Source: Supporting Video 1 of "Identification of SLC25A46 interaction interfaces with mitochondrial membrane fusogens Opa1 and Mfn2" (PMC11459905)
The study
SLC25A46 is a mitochondrial outer-membrane protein previously reported to associate with the membrane fusion GTPases Opa1 and Mfn2. The authors study which parts of the proteins make contact, then express SLC25A46 variants in cells.

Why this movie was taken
To compare mitochondria in live human colorectal carcinoma HCT116 cells. The 3 x 3 labelled panels are, top row: WT, SLC25A46 knockout (KO), KO + SLC25A46; middle row: KO + G249D, R257Q or R340C (substitutions examined with the disease mutations); bottom row: KO + I349D (altered at the modelled Opa1 contact surface), del2-83 (lacks most of the cytosolic N-terminal region), and R257A,R347A (also at the modelled Opa1 contact surface). White signal is PKmito Deep Red, which stains mitochondria; confocal microscopy. The text implies serum-free medium, but the caption does not say so. Stated timing is 15 s per frame for 5 min, although the stated playback speed does not match this exactly; no clock is printed. Scale bar 10 µm.

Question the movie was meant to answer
What do the mitochondria look like, and how do they behave over minutes, in each cell line, and do the lines differ?

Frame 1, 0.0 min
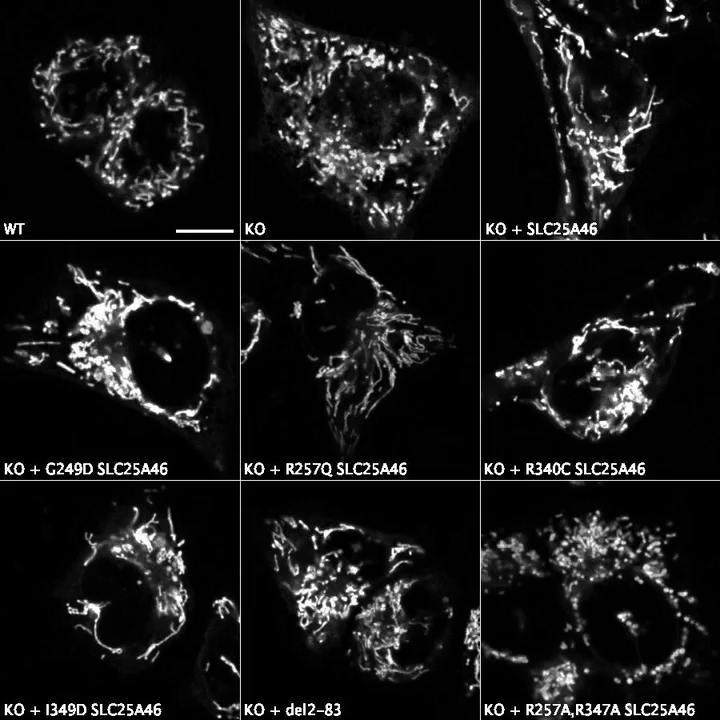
Mitochondria in these HCT116 cells form a population of tubules whose length reflects a running balance between fusion and division, while motors carry them along microtubules. From other work, Mfn1 and Mfn2 fuse outer membranes, Opa1 fuses inner membranes and shapes cristae, and Drp1 drives division. SLC25A46 sits in the outer membrane, where it could link the two fusion machineries; its loss has been reported to lengthen mitochondria in some cell types and fragment them in others. The knockout and its add-back variants ask which parts of the protein set this balance.

At the start, WT cells hold mostly short to medium, curved tubules around the nucleus. The KO cell has many more dots and short rods, consistent with fusion lagging behind division, whereas the cell with SLC25A46 restored contains longer tubules. The R257Q cell carries long, slender filaments fanning into its extensions, probably along microtubules. G249D, R340C, I349D and del2-83 cells mix tubules with dense clusters beside the nucleus, where thickness and overlap hide individual lengths. R257A,R347A mitochondria are mostly short fragments, resembling KO. All lines retain dye, so none has obviously lost mitochondrial staining, but one or a few cells per line, seen in thin optical sections, cannot establish a genotype effect.

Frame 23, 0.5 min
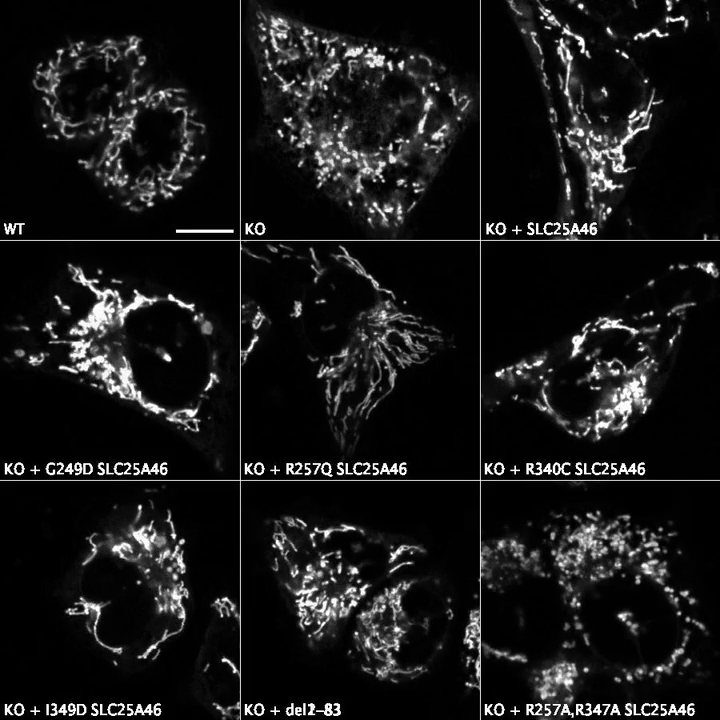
Over these 30 seconds, the mitochondria mostly jostle and bend in place while each cell keeps its overall architecture. The clearest long-range movement is in the G249D cell: a straight rod about 8 µm long slides lengthwise toward the perinuclear cluster, its tail advancing about 5 µm in the first 20 seconds and then nearly stopping as its front runs into the cluster. A one-way run of roughly 0.3 µm/s followed by a pause fits motor-driven transport along a microtubule, probably by dynein if the minus ends lie near the nucleus, and shows that at least some mitochondria in this cell remain mobile.

KO fragments shift position without assembling into long tubules, and R257A,R347A mitochondria also stay short. WT tubules flex and slip past one another. The R257Q filaments remain long and converge beside the nucleus, as expected if they follow microtubules radiating from an organizing centre; on one side of the fan they skirt a rounded, unstained space about 3 µm across. The length differences therefore persist while the organelles move. I cannot assign any contact or gap to fusion or division, because crossing tubules and movement out of the optical section could look the same.

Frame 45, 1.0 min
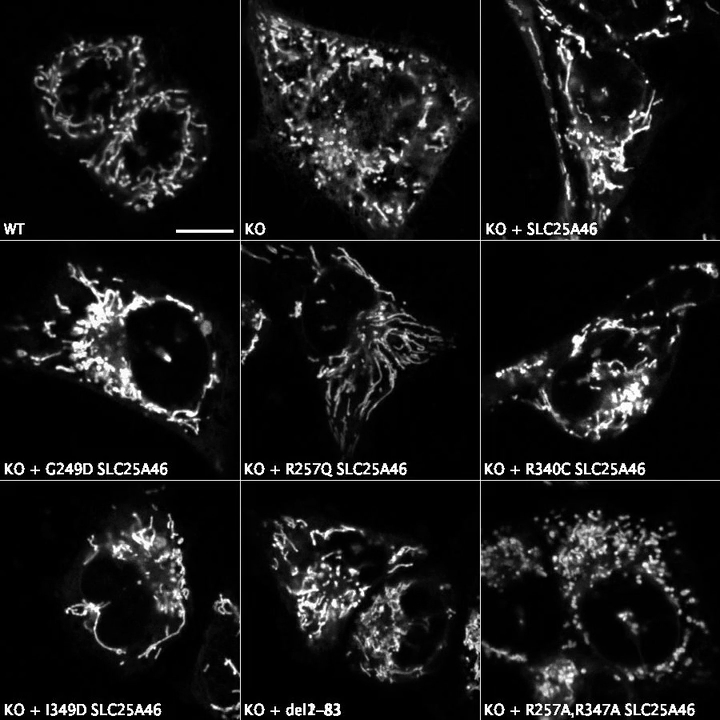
In the G249D cell's extension, mitochondria keep being drawn toward the nucleus: the tail of the sliding rod creeps farther into the perinuclear cluster, and a knotted mitochondrion beside its old track unfolds within about 20 seconds into a tubule that reaches toward the same cluster. Pulling on one end, probably by a motor on a microtubule while the rest stays tethered, would uncoil it this way; unbending of an elastic tubule after release is the alternative.

Elsewhere mitochondria change shape within networks that hold their character. In the R257Q cell, filaments close round the unstained space on one side of the fan until they enclose it, while their inner ends stay gathered beside the nucleus. The ends of the I349D mitochondrion beside the nucleus bend together into a more complete loop.

KO dots and rods rearrange around the nucleus without building a longer network, and R257A,R347A mitochondria remain short, so their fragmented look is not a momentary arrangement. In R340C, the arc over the nucleus dims toward one end but stays continuous, so it gives no evidence of division.

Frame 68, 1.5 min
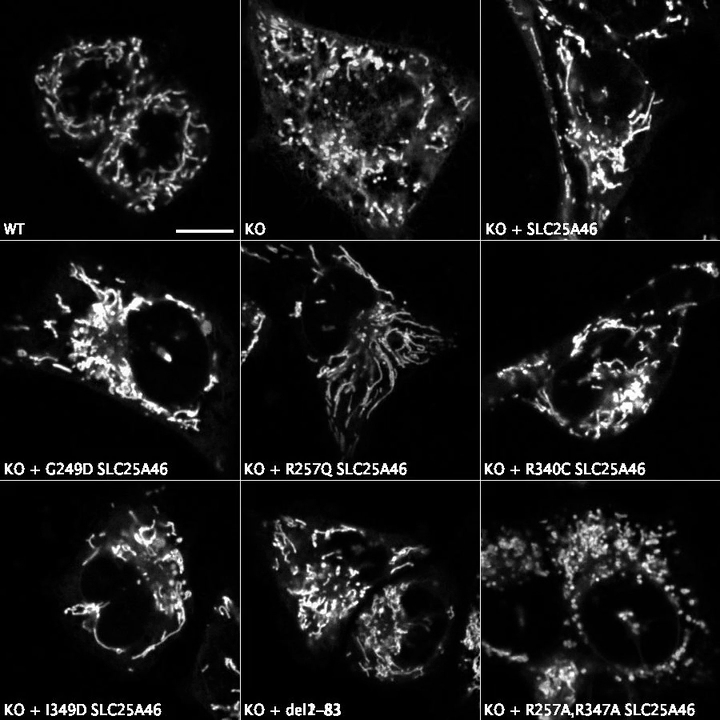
Mitochondria are still being bent and repositioned faster than any of these populations obviously changes its overall length, so the fusion-division balance looks stable on this timescale. In the R257Q cell, the filaments round the unstained space now form a clearer ring about 3 µm across, while the rest of the fan stays extended. The space itself has kept its place and size, so filaments seem to be wrapping something already there: an unlabelled vesicle, vacuole or droplet may be holding them aside, or tethered tubules may simply leave a gap; the dye cannot tell these apart.

In the I349D cell, the loop beside the nucleus narrows and then begins to widen again without closing, and on the opposite side a straight tubule curls over into a hook within about 20 seconds, so bending here is quick and reversible. The last visible tail of the sliding G249D rod disappears into the perinuclear cluster. In R340C, the arc over the nucleus remains continuous.

Some KO mitochondria near the nucleus now form a longer, curved chain, but end-to-end alignment could produce this without fusion, and dots and short rods still dominate. R257A,R347A mitochondria remain mostly short.

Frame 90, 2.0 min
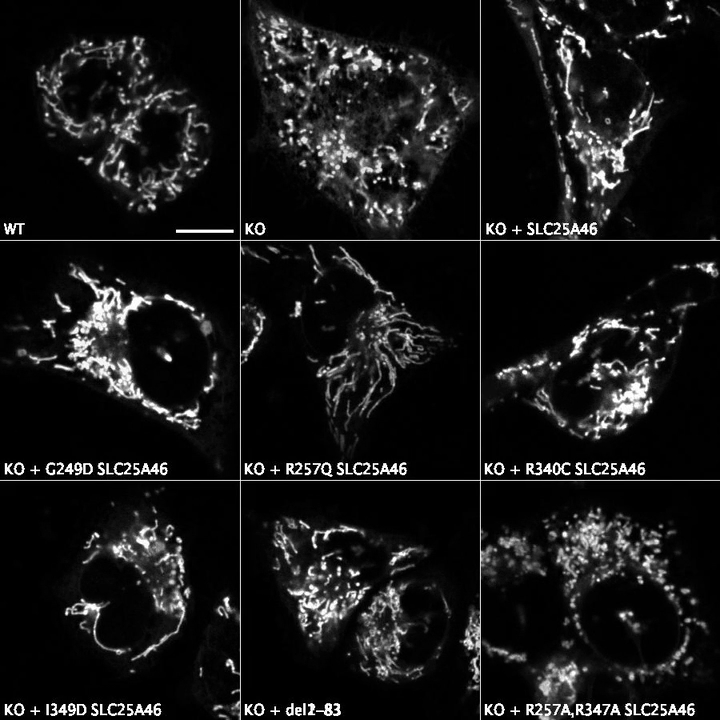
Mitochondrial shape starts to change in the cell with SLC25A46 restored: beneath the nucleus, thin strands that bridged the network become fainter and less continuous while separate short bodies stand out, although the long oblique tubule beside them persists. More division than fusion would do this, but strands tilting out of the section or rounding under stress would look similar.

In the other lines bending dominates. The R257Q filaments still enclose an open space of the same size, with one strand and a faint spot at its edge, and the long fan stays extended. That persistence favours an unlabelled body or a stable tethered arrangement over a chance crossing of curling filaments. In the I349D cell, the hooked tubule curls almost into a ring, while the bundle above the nucleus stays compact around a smaller opening. In one del2-83 cell, a slender tubule becomes much clearer along the far side of the nucleus, either extending along the envelope or drifting into focus.

KO mitochondria near the nucleus stand out as separate round dots, some in a row, and the earlier chain looks broken up; this supports alignment without lasting fusion, though division is also possible. A faint haze between KO mitochondria and over the nucleus has strengthened. R257A,R347A mitochondria likewise remain short and rounded.

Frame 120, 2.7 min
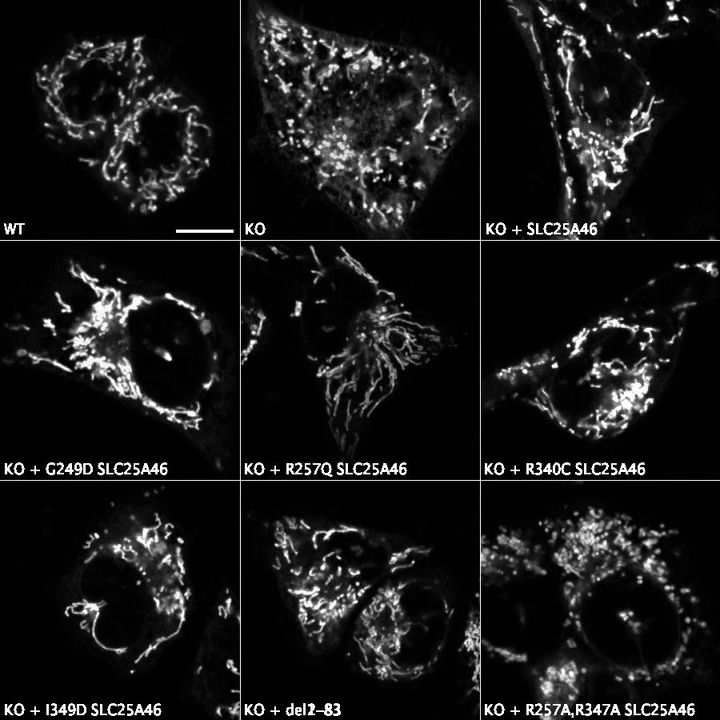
The perinuclear network in the restored cell goes on giving way to separate short and rounded bodies, so this cell does change its mitochondrial form within about a minute. The connected stretches beneath its nucleus are now well under half their earlier length. Net division would explain it, but stress-driven rounding or tilting of strands out of the section would add to the effect.

In the R257Q cell, the filaments still encircle the same open space, about 3 µm across. In the G249D extension, two tubules lying along the cell edge, one dim and one bright, swing into line and meet end to end. They read as one long mitochondrion at this moment, but each keeps its own brightness, so nothing yet shows that their contents have mixed.

The del2-83 tubule on the far side of the nucleus dims somewhat but stays in place, which fits a small change of focus better than growth or loss. WT tubules beside one nucleus draw their lower ends together into a narrow hairpin. KO dots crowd together yet remain separate, so close contact alone does not build visible tubules over this interval. R257A,R347A mitochondria also stay short.

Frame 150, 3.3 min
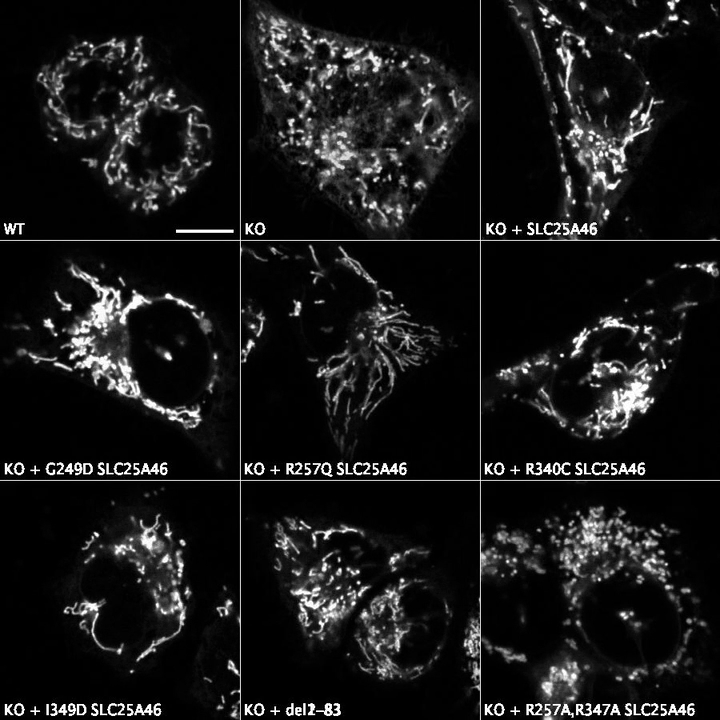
Mitochondria meet end to end and part again without obvious exchange. In the G249D cell, the dim and bright tubules at the cell edge stay in contact for about 30 seconds, then stand apart with their brightness still different. A brief touch or overlap is the simplest reading; a transient fusion that left the contents unequal is possible.

In WT, the lower ends of two tubules beside one nucleus meet, closing the hairpin into a U, and begin to loosen toward the end of the interval. In the I349D cell, the bundle beside the nucleus opens into a wavy strand with one free arm, and the hooked tubule on the opposite side straightens. These bends are passing arrangements, probably set by motors and moving microtubules.

The R257Q filaments keep their ring round an open space of unchanged size; strands lie along one edge but none closes it. Perinuclear bodies in the restored cell remain short and round, so its change has not reversed. KO rods rearrange near one edge while dots still dominate, and R257A,R347A mitochondria jostle as densely packed short bodies. Crowding still produces no obvious elongation in either line, consistent with limited net fusion, although individual events cannot be resolved.

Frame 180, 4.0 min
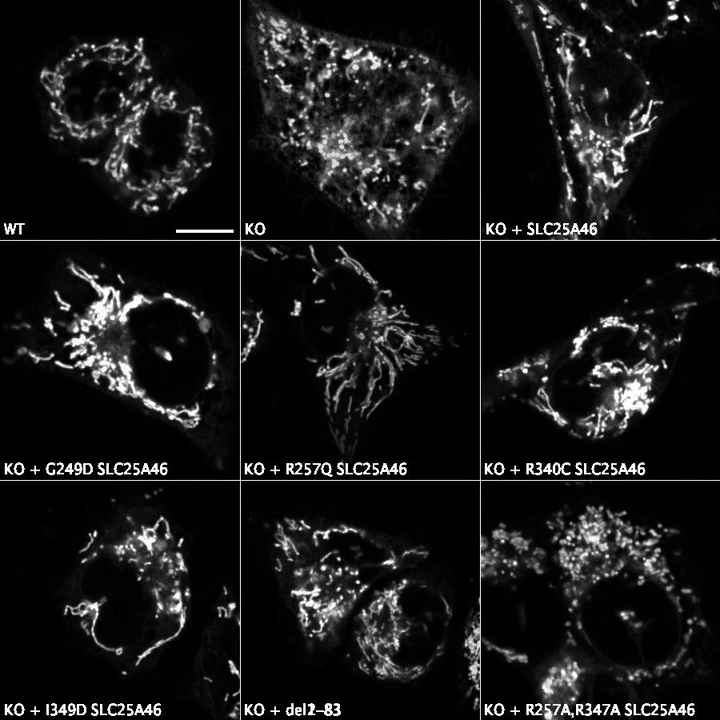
In the I349D cell, two separate tubules meet: one rises from the bundle above the nucleus, the other stands at the cell edge, and their tips come together to form a single peaked arch by the end of the interval. The signal is continuous across the junction. Tip-to-tip fusion would give this, but two tips touching or overlapping within the resolution limit would too.

At the end of the long tubule beside the same nucleus, a short projecting tail folds in and the small curl there closes into a clearer ring. The tip has probably curled back on itself, though a local swelling with a dim centre would look alike.

In R340C, slender tubules at one corner of the nucleus open into a narrow loop, and neighbouring strands in the long R257Q fan bow apart; both fit flexible tubules held at some points and pulled between them. The R257Q ring keeps its open space. The WT hairpin collapses into a cluster of short pieces. In G249D, the two tubules at the cell edge remain apart, so their contact was temporary. KO dots and short rods, and R257A,R347A fragments, reshuffle without forming longer tubules.

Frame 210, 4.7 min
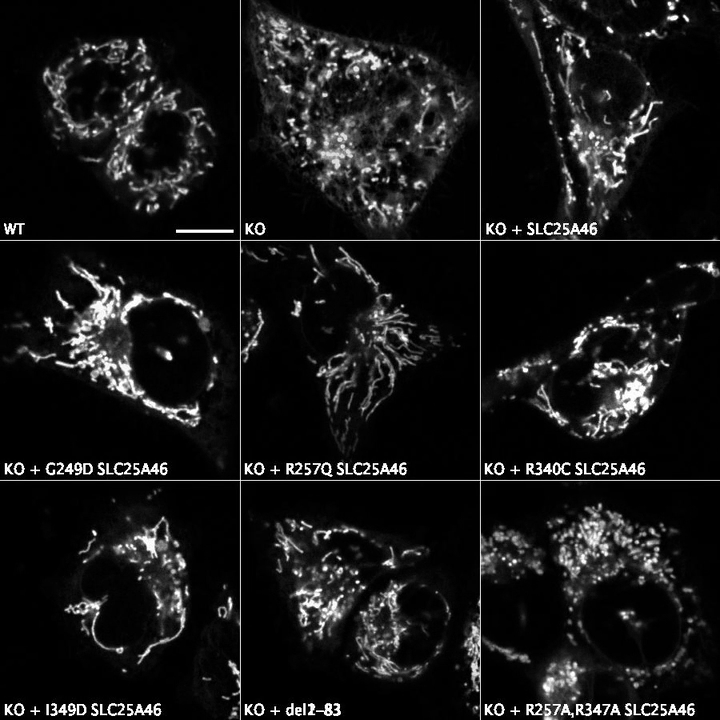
The outer ends of the R257Q fan break up: in the extension's tip, filaments that had run out continuously are cut off by a dark gap within about 20 seconds, leaving a group of short pieces, while the inner fan stays long and radial. Division would do this, but the middle stretches could also have tilted out of the thin section. The ring beside them begins to tighten around its open space.

In the I349D cell, the peaked arch made by two meeting tubules holds throughout, its signal still continuous across the peak. A join lasting tens of seconds while the cell moves favours attachment, possibly fusion, over a chance crossing, but one dye cannot show that contents mixed. Beside the nucleus the wavy strands fold into two small loops, and the ring at the long tubule's end looks less open for a time, fitting partial uncurling or a slight change in focus.

In KO, several bodies clustered beside the nucleus have dim centres and persist through the interval; they may be swollen mitochondria or tubules closed into rings, which this dye cannot separate. Neither KO nor R257A,R347A mitochondria build a longer network. This is consistent with low net fusion, but shape alone cannot show whether fusion is impaired or division increased.

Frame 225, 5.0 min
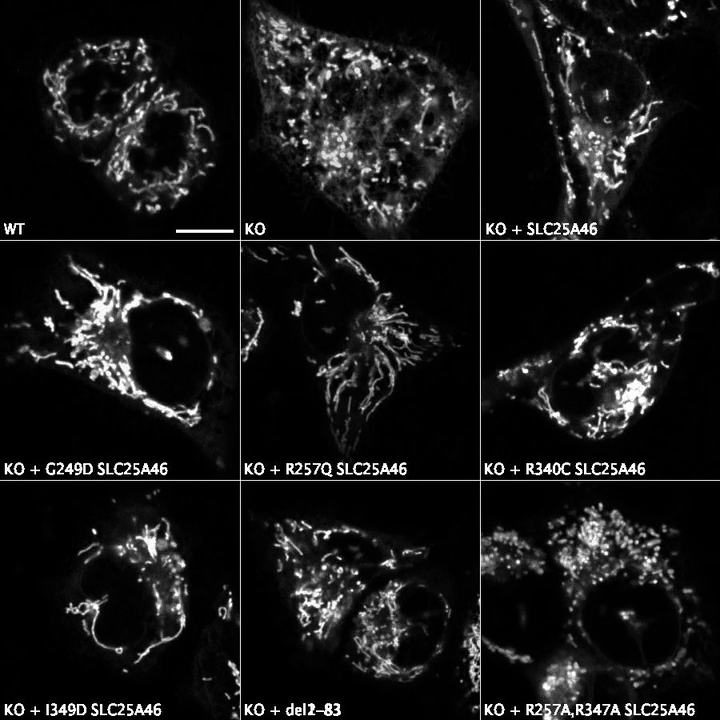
The I349D arch comes apart in this last 20 seconds: a gap opens on the inner side of its peak, and the peak itself stays with the outer tubule, which curls over. If real, parting at a different point from where the tips met would be division after fusion, with a piece passed across; the inner tubule dipping out of the section or pulling back remains possible. The tiny ring at the long tubule's end stays visible and opens again, so a curled or ring-closed tip is likelier than lasting uncurling. In R340C, the narrow loop beside the nucleus draws together at its outer end; its strands may be touching or only overlapping.

Across five minutes, R257Q filaments stayed long and radial apart from their broken outer ends, and the space they ring has narrowed to about 2 µm. KO and R257A,R347A mitochondria stayed short despite movement and crowding, while the restored cell ended with rounder perinuclear mitochondria than it began with. In these cells, the R257A,R347A protein therefore appears not to restore tubules, possibly because contact with Opa1 is weakened. R257Q is compatible with elongation, as in knockout fibroblasts expressing this variant [PMC10052876]. Expression level and cell-to-cell variation could also contribute, and fusion itself was not measured.

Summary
Mitochondrial length reflects fusion against division, while motors and the cytoskeleton move and bend the organelles. At 0.0 min, WT cells held short to medium tubules, the KO cell mostly dots and short rods, and the restored cell longer tubules. R257Q filaments were long and radial, while R257A,R347A mitochondria were short. In the first 20 seconds a G249D rod slid about 5 µm toward the perinuclear cluster, probably along a microtubule, and by 1.3 min its tail had disappeared into it. Local bending then dominated in most cells. R257Q filaments surrounded an unstained space about 3 µm across that kept its place from 0.0 min, was fully enclosed from 1.0 min, never closed, and narrowed to about 2 µm by 5.0.

Two cells changed more. In the restored cell, the perinuclear network broke into shorter, rounder bodies between about 1.5 and 2.5 min and did not recover. In R257Q, outer filament ends became interrupted from about 4.2 min. Tips also met: two G249D tubules touched from 2.7 to about 3.2 min and parted, and two I349D tubules joined into an arch from 4.0 to about 4.8 min that was open again at 5.0. No fusion or division event could be assigned with confidence. The movie holds 31 distinct images, so speeds assume about 10 s between them; at the stated 15 s they would be a third slower.

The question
The movie answers partly. It shows appearance and movement clearly: mitochondria moved in every line, and most differences between the displayed cells persisted from 0.0 to 5.0 min. KO and R257A,R347A mitochondria were shortest, R257Q longest, and WT intermediate. Restored SLC25A46 gave longer tubules up to about 1.5 min, then rounder perinuclear bodies, so its resemblance to the other lines depends on when it is judged. G249D, R340C, I349D and del2-83 cells mixed tubules with dense clusters that hide individual lengths; I349D clearly kept some long tubules. A fragmented knockout and elongated R257Q cells match findings in human fibroblasts [PMC10052876].

One or a few cells per line cannot show that genotype causes these differences. Expression, cell shape and section depth could contribute, and neither fusion rate nor contact with Opa1 was measured.

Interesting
1. In the restored cell, the connected length of stained mitochondria about halved between 1.5 and 2.5 min, while WT showed no comparable loss. In KO, haze between mitochondria rose from the start and was marked by 2.0 min, with more bodies showing dim centres later. This could be light or medium stress, swelling, or dye leaving partly depolarized mitochondria; related PK Mito dyes need membrane potential to accumulate, although they are designed for low phototoxicity [PMC8161535]. I am fairly sure of the shapes, unsure of the cause. Vary light dose and medium, and pair a potential-independent matrix marker with a membrane-potential dye.

2. The I349D arch is the best candidate for fusion followed by division: its parting point lay inside the original peak, as if a piece had changed owner. Overlap and focus could mimic this. The same cell's long tubule carried a small curl from 0.0 min that closed into a clearer ring at 3.5 min, either a curled tip, a tip fused to its own side, or a swelling. Super-resolution imaging and matrix photoactivation would help with both.

3. Small stained bodies lie within the nuclear outlines of the G249D and R257A,R347A cells and barely move for five minutes. Mitochondria may be held in nuclear grooves or invaginations, or simply lie above or below the nucleus. Their persistence is clear, their location uncertain. Z-stacks with a nuclear-envelope marker would tell.

